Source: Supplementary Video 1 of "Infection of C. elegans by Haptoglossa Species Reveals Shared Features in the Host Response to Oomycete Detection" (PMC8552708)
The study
The authors study Haptoglossa, a genus of oomycetes that parasitise nematodes, using the nematode Caenorhabditis elegans as a laboratory host. Haptoglossa makes specialised gun cells, which are known from earlier work to fire a needle-like structure and inject a single-celled sporidium into the host. The authors examine the infection by microscopy and measure the host's response.

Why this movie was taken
To watch a live worm on a plate carrying the pathogen. The worm is C. elegans N2 (wild type); the pathogen is Haptoglossa sp. strain NICo1, isolated in Taiwan, whose non-motile spores develop into gun cells. It is a single panel that looks like unstained transmitted light at low magnification, with no fluorescent marker. Nothing in the frames is labelled, so which particles are spores or gun cells is not indicated. Worm age, frame interval, playback speed and scale are not stated; no clock or scale bar is visible in the first and last frames.

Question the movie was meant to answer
How does the worm move and behave when it meets spores or gun cells on the plate?

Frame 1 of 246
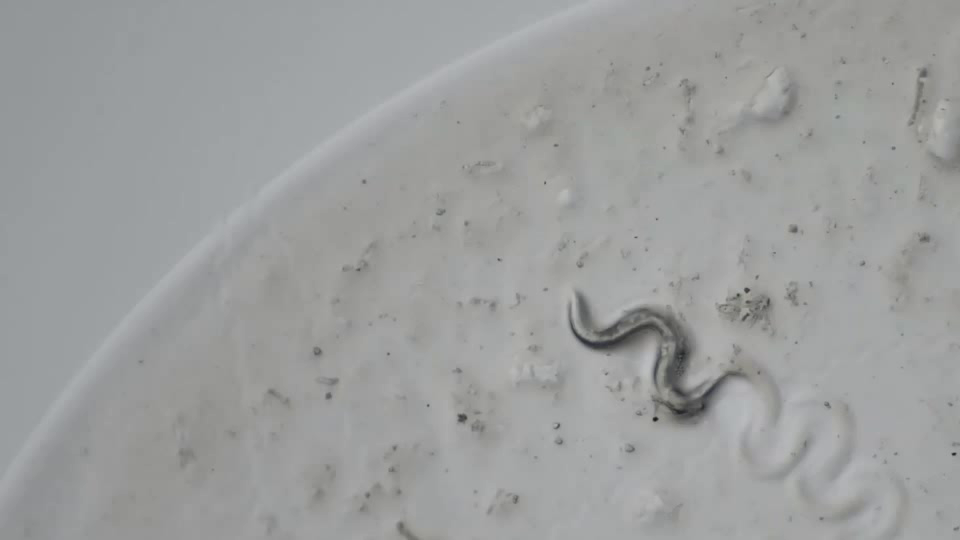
The worm, a wild-type *C. elegans*, has been crawling forward over the plate surface. Its body holds about one and a half waves, and from its finely tapered tail runs a sinuous groove of similar wavelength, the record of its recent path, so the blunter end pointing away from that groove is the head. In *C. elegans*, motor neurons contract the dorsal and ventral body-wall muscles in alternation against a pressurised cuticle. Bends start near the head and travel to the tail, pushing on the surface held against the body by a thin water film. The regular groove suggests that this motor pattern was intact until now.

The other partner is Haptoglossa, whose non-motile spores develop into gun cells. From earlier work, a gun cell fires a needle-like structure through the cuticle and injects a sporidium. Because the parasite cannot pursue its host, the worm's own crawling should bring about contact. Dark grains and clumps are scattered around the worm and lie against its mid-body and rear bends, but which are spores, gun cells or ordinary debris cannot be told here. The movie tests whether the worm pauses, reverses or turns away on meeting them, or simply crawls on. A single frame shows neither current speed nor infection.

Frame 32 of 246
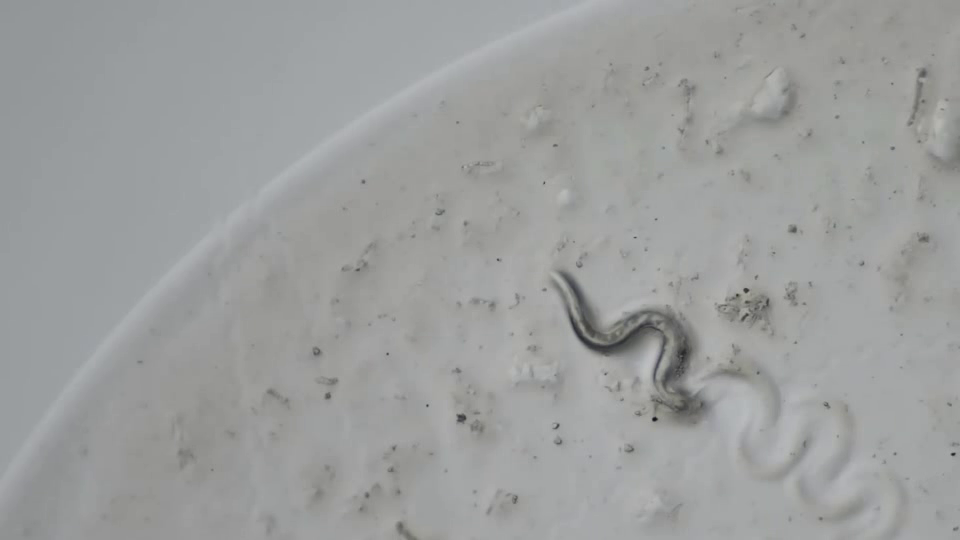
The worm crawls slowly forward, confirming the head end. The head extends beyond its first bend while the tail slides out of the groove behind, which now lies empty where the tail had been. The bends stay almost fixed relative to the surrounding grains as the body threads through them, so the waves travel backward along the body at about the speed the worm advances, with little slip. This is what alternating dorsal and ventral muscle contraction produces when the surface resists sideways motion.

The head first straightens, then its tip begins to curve to the other side, probably starting the next half-wave. In *C. elegans* the head also carries the main chemical and touch sensors, so each swing samples the ground ahead.

The flanks slide past the grains and the rear clump without a visible pause, reversal or recoil. If any are gun cells, contact has not visibly disturbed movement, but neither needle firing nor injection can be resolved here.

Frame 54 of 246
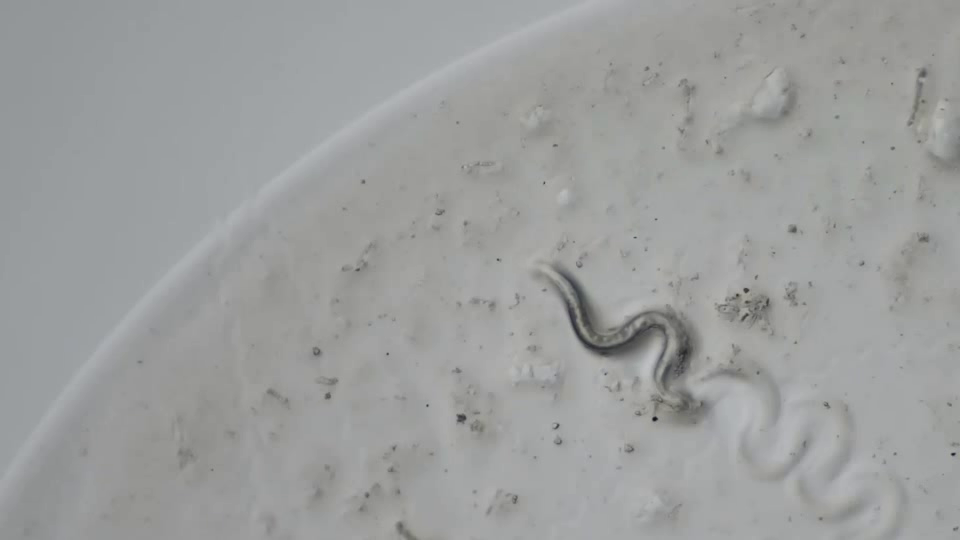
The worm keeps crawling forward, slowly, and carries on the head swing that had just begun. Its head tip advances by less than a tenth of a body length and curves to the opposite side, so the front now carries a new shallow bend. Body-wall muscle on one side of the head has presumably shortened while the other relaxed, and this bend should pass backward as the next half-wave.

Behind the head, the two main bends hold their place among the grains while the pale patches inside the trunk creep forward through them. The trunk therefore still follows the path set by the head, with little slip.

The rear lies across the grainy clump, which stays in place with no obvious dragging. Prolonged contact like this would give any gun cells there a chance to fire, but the worm neither reverses nor recoils. The slow pace could reflect foraging or drag from the surface as easily as the pathogen.

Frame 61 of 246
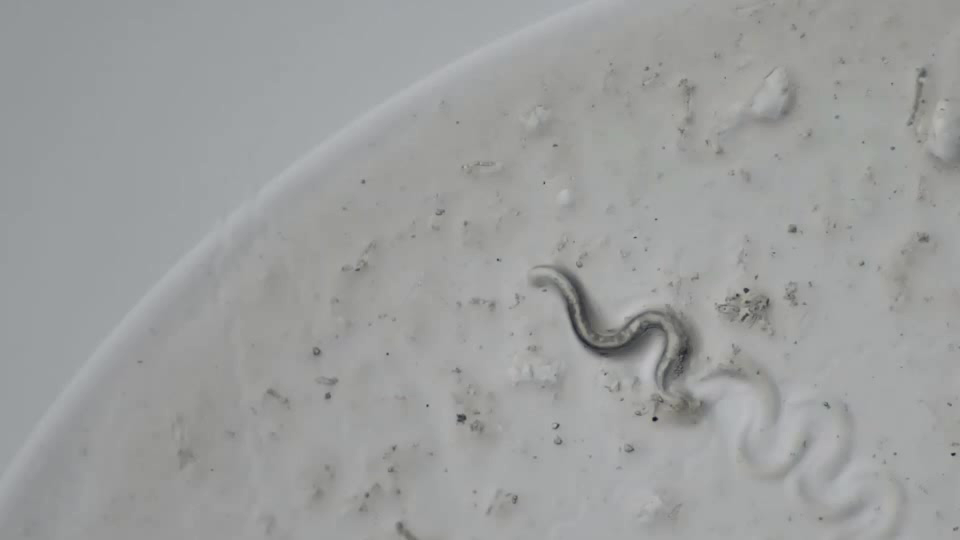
The worm deepens the bend at its head while its trunk keeps creeping forward at the same steady pace, only about a fiftieth of a body length in this short interval. The head tip, almost straight at the start, curls steadily into a short hook. The hook is opposite to the first trunk bend, as expected if body-wall muscle on one side of the head keeps shortening while the other side lengthens. In *C. elegans*, head muscles receive much of their input from the nerve ring, which lets the head bend partly independently of the trunk.

The two trunk bends and the tail over the grainy clump keep nearly the same shape and place, so the new bend has not yet visibly travelled backward. Because the pale patches inside the trunk do not pause, the worm is probably steering as it crawls. The swing is smooth, without a reversal or sudden recoil, and the head tip touches no obvious grain, so there is no sign here of avoidance or of a response to gun-cell firing.

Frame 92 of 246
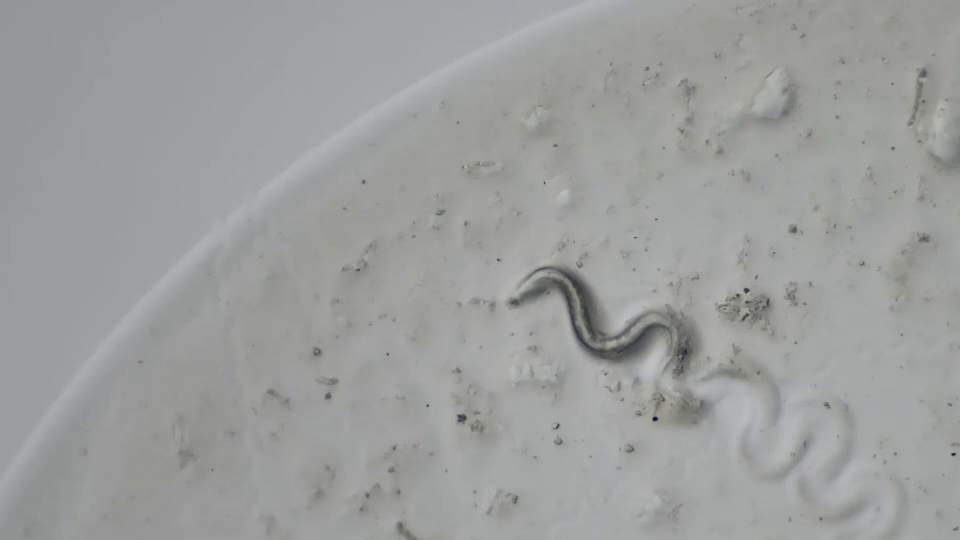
The worm converts the head hook into a new half-wave and keeps crawling at an unbroken pace. Its tip curves down and forward, and more of the body feeds through the hook, leaving a rounded bend at nearly the same place on the surface. That bend therefore lies farther back along the body than before, as expected when muscle contraction passes from head to trunk. The head hook was steering into the next stride.

The trunk follows through its two older bends, while the narrowing tail draws out of the grainy clump, leaving the grains behind.

The nose now meets a small curved grain that lay ahead of it. It touches the grain by about frame 80 and then slides over it, so that the two overlap and the tip looks darker. In *C. elegans*, touch to the nose can trigger reversal, mainly through the ASH sensory neurons (PMC2729924), yet the worm crawls on over the grain with no withdrawal by the last frame. Whether the grain is Haptoglossa, or has fired, cannot be told.

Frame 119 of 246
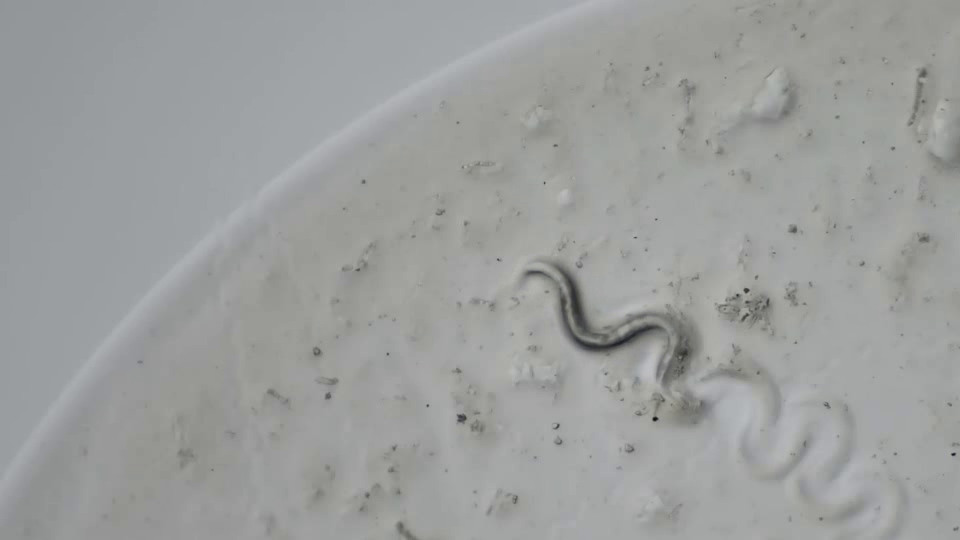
The worm stops advancing and abruptly reverses, the first backward movement in the movie. It creeps a little farther over the grain at its nose, slows for a few frames, and at about frame 106 the whole body switches direction almost together. It then backs at least twice as fast as it had crawled. The head draws back around its hook, leaving an empty groove ahead, while the tail slides back to the grainy clump. Behind the head the body retraces its own path with little slip, so the bends must now pass from tail to head. In *C. elegans*, command interneurons such as AVA drive this through A-type motor neurons (PMC5780044), while the forward circuit is suppressed.

The retreating nose uncovers the grain, and the grain's upper arm, upright before, is now bent over toward the direction the worm had been crawling. The nose therefore really touched and pushed it. Touch or chemical sensing through neurons such as ASH could have triggered the reversal. The contact had lasted more than twenty frames, however, so this was no instant recoil, and *C. elegans* also reverses spontaneously. Neither avoidance of Haptoglossa nor gun-cell firing is shown.

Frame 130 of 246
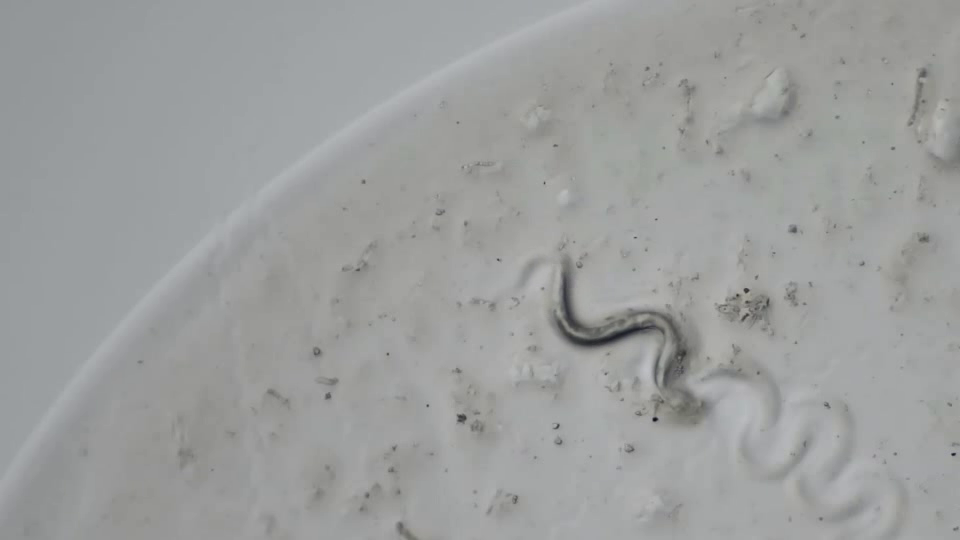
The worm continues its reversal, drawing its head back out of the last hook until an arc of groove lies empty ahead. The retreat is smooth, still faster than the forward crawl, and covers only a fraction of a body length. Early on, the head retraces the groove. Later, the front of the body straightens and stands slightly to one side of it, while the first trunk bend tightens. Head and neck muscles have probably changed their dorsal–ventral balance, so the front of the worm is no longer just replaying its path backward. In *C. elegans*, a reversal often ends with a head swing and a new heading, but forward movement has not resumed here.

The tail end presses into the grainy clump, where its tip is hard to follow, so the worm backs into particles as it leaves the ground ahead. The head also now lies beside other small grains. Sustained, coordinated backing argues against paralysis, but does not identify the trigger: aversion, touch and spontaneous reversal all remain possible.

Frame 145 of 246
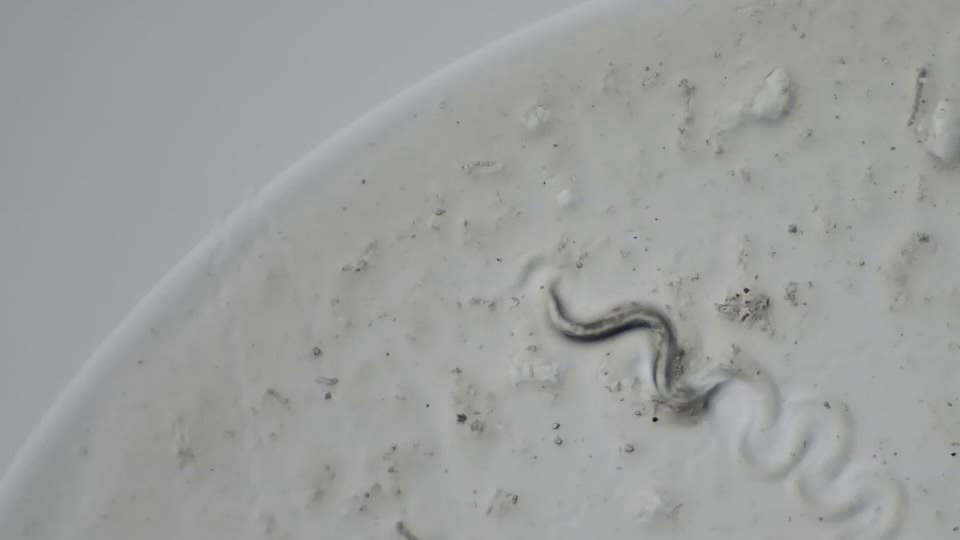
The worm keeps reversing, and its tail now leads through the grainy clump and out the other side. The tapered tip emerges gradually and slides into the old groove, turning along it, while the head draws farther back and leaves more empty groove ahead. The two trunk bends hold almost the same places among the grains, so relative to the body they move toward the head. Posterior muscles are probably starting each bend, with the groove walls helping to guide the tail. This narrows my last note: only the head left its track, while the rest of the body still retraces it. The head also leans gently from one side to the other, but no sharp turn or forward run has begun.

In *C. elegans*, posterior touch through PLM neurons favours forward movement, yet backing through the clump does not stop this retreat. Either the contact is weak or the backward drive prevails. Some clump grains could be gun cells, but no firing or recoil is visible.

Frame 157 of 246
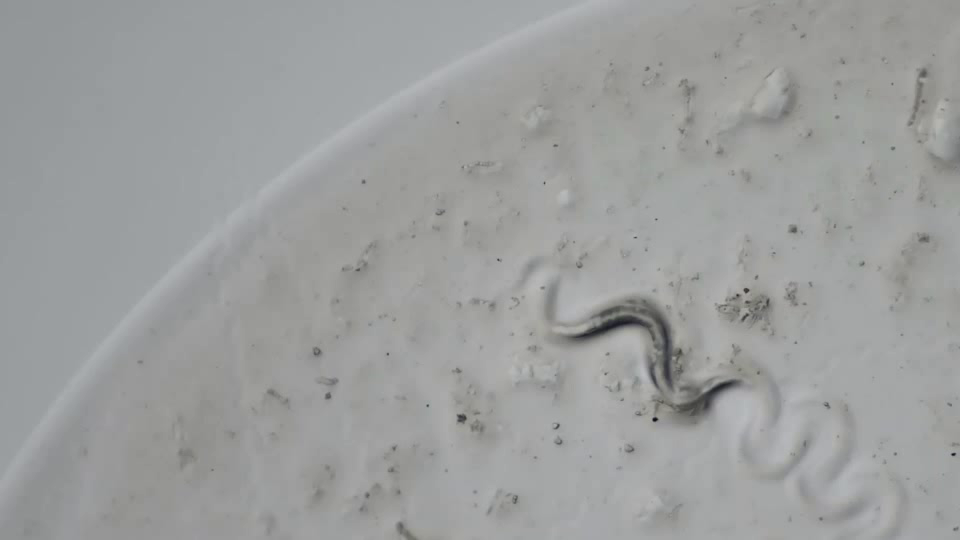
The worm keeps backing steadily, and the bend nearest its head now runs off the front of the body. The head slides down and around that bend by roughly a sixth of a body length, leaving an empty groove where it had lain, and ends pointing nearly straight along the neck. The tail feeds farther into the old groove beyond the clump. The rear half stays on its earlier track, so the tail-to-head wave is still being renewed from behind with little slip there. The front third is less well held: it lies about half a body width to the side of the path it took going forward.

Between body and tail, the grainy clump is beginning to heap up against the inner side of the rear bend, so backing disturbs particles that forward crawling had left in place.

The head's earlier leaning has largely stopped. In *C. elegans*, touch-evoked reversals suppress head swings through tyramine released from RIM neurons (PMC3614513). That could be happening here, but groove walls could also hold the head in line, so it does not identify the trigger. In other work, longer reversals more often end in a sharp turn; none has begun. The coordinated backing still shows no sign of paralysis.

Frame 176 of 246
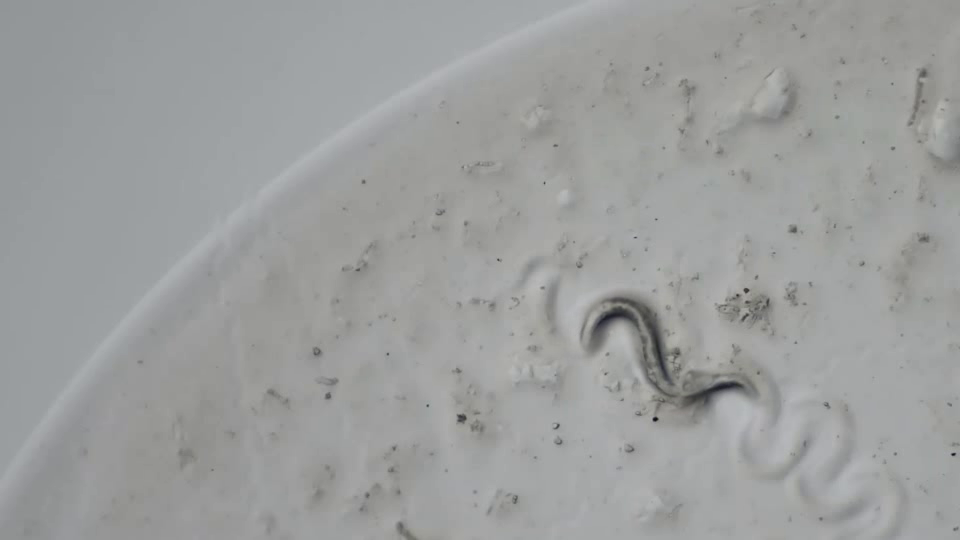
The worm keeps backing but now curls its head sharply to one side, possibly starting the reorientation that was absent until now. At first the head draws back nearly straight. It then leaves the groove and bends steadily toward the inside of the first trunk bend, until the front of the body forms a hook pointing partly back toward the mid-body. Muscles on the inner side of the head and neck must be shortening while those opposite lengthen.

Meanwhile the trunk no longer threads a fixed path. Its front bend slides sideways by up to about a body width, peeling the trunk off the mid-body grains it had rubbed against, so the backward wave now slips over the surface. The tail feeds farther along the inner side of the old groove. The heaped clump material shifts backward beside the rear trunk, pushed or carried by the body.

In *C. elegans*, long reversals often finish with a deep ventral bend, the omega turn, which may be triggered by RIV motor neurons (PMC3614513). This could be its onset, but the hook is still open and the ventral side cannot be identified. Such a turn would point the worm away from the ground ahead, yet it also follows spontaneous reversals, so it does not establish avoidance of Haptoglossa.

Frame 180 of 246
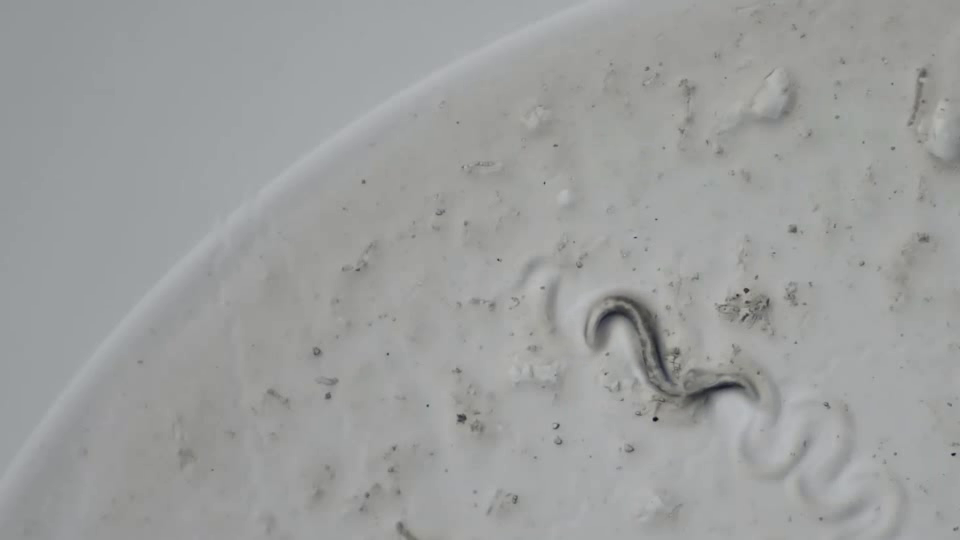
The worm tightens its head hook slightly while the rest of its body keeps backing at the same pace as before. The head tip moves a little farther toward the inside of the first trunk bend, and the patches inside the trunk and the tail slip backward by a little over a hundredth of a body length, about what this short interval allows. Muscles on the inner side of the head and neck are therefore probably still shortening while the wave from the tail keeps pulling the body back.

In *C. elegans*, a reversal commonly gives way to a turn when drive to the backward motor neurons falls and head-bending neurons take over. That handover is not seen here: head bending and backward drive run together. The hook remains open, well short of the head meeting the body, and forward crawling has not resumed, so an omega turn remains only a possibility.

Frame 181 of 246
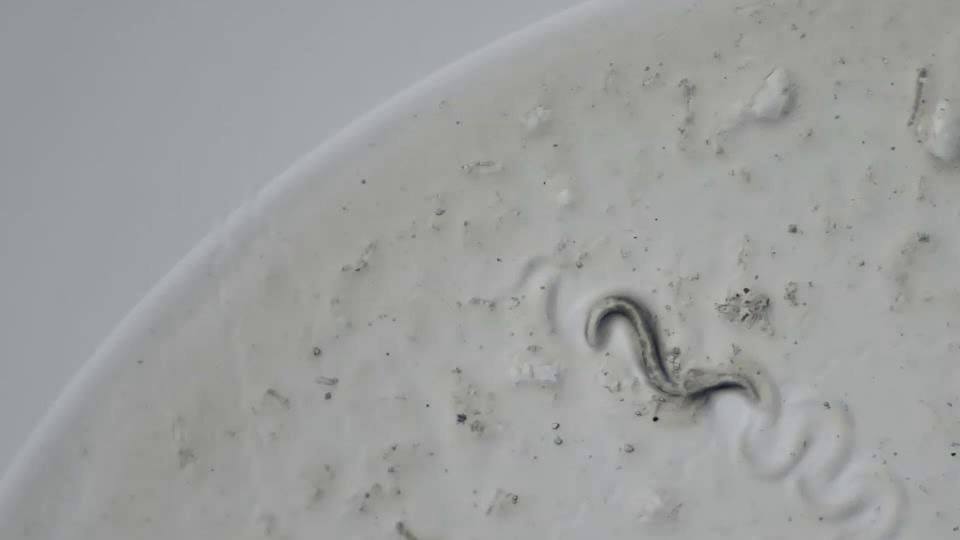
The worm keeps its posture over this single-frame step: the open head hook, the trunk bend beside the grains and the tail along the old groove all keep their shape. The body still slips backward, but by only about three thousandths of a body length, in line with its steady backing and at the limit of what one frame can reveal. There is therefore no sign of a pause between reversing and turning, and a step this short neither supports nor weakens a coming turn.

The inner head and neck muscles are probably still holding tension to keep the hook bent, though the surface film could also help hold its shape. The body beside the clump shows no sudden twitch, but a needle shot from a gun cell would be far too small to see here, so this does not rule one out.

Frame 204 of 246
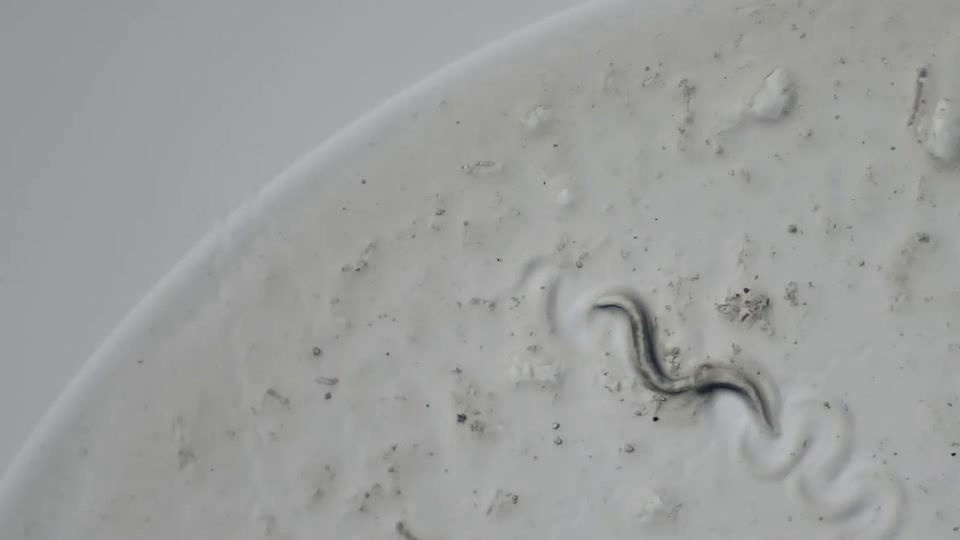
The worm keeps backing without a break and opens its head hook instead of closing it into a turn. The tail advances a little over a tenth of a body length, running inside the loop of the old groove rather than along it, and more of the rear body passes the clump site. At the same time the head changes, steadily, from pointing back toward the mid-body to pointing out over the ground it has left. The hook was one deep head bend, not the start of an omega turn.

The unbending looks largely passive. As the body is drawn back, the head slides around the curve of its own hook, staying within about half a body width of it, and the bend comes to lie closer to the head tip. The inner head muscles have probably relaxed as well. The backward motor drive evidently persists.

The heap of clump material moves tailward with the rear trunk while grains on the surface nearby stay put, so the worm is probably carrying some particles along on its cuticle. The smooth backing argues against paralysis, but still does not reveal what triggered the reversal or whether any gun cell fired.

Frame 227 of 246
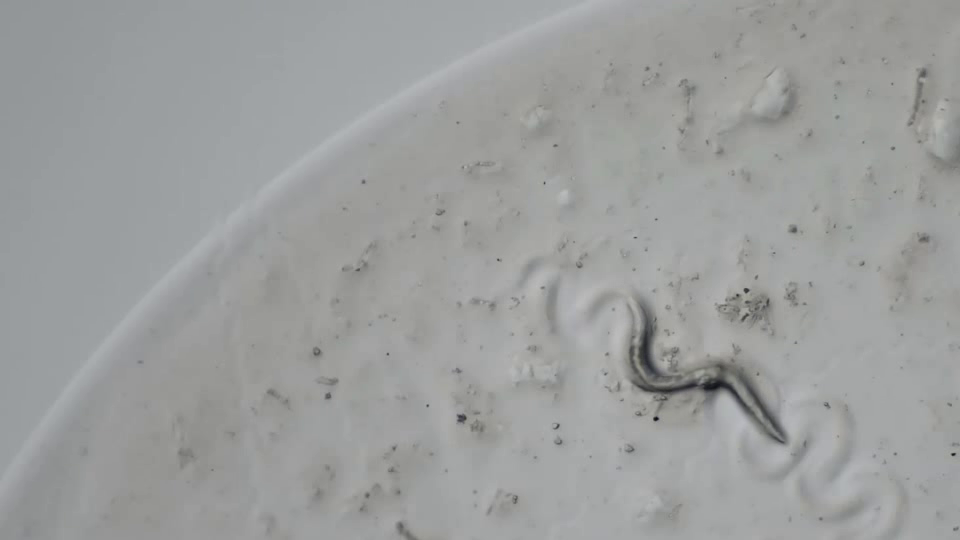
The worm keeps backing, somewhat more slowly toward the end, and the first bend now runs off its head. The tip slides back around that bend, leaving an empty arc of groove, and the head ends nearly in line with the neck. This supports the passive part of my last explanation: the path can unbend the head as the body draws through it, without an active outward swing.

The rear changes differently. Its bend flattens and the trunk shifts farther inward, widening the empty arc on the outer side, so the muscles there have probably evened out their dorsal–ventral tension. The nearly straight tail points across the loop of the old groove.

Clump material keeps riding backward at nearly the body's own pace and now straddles the rear trunk as a pale heap. The clump site behind it is left thinner. Any gun cells in that heap would stay against the cuticle, but nothing here identifies them.

The head retreats farther than the tail advances, so the deepening front trunk bend or slight body shortening may take up the difference. No turn, forward run or paralysis is evident, and the trigger stays unknown.

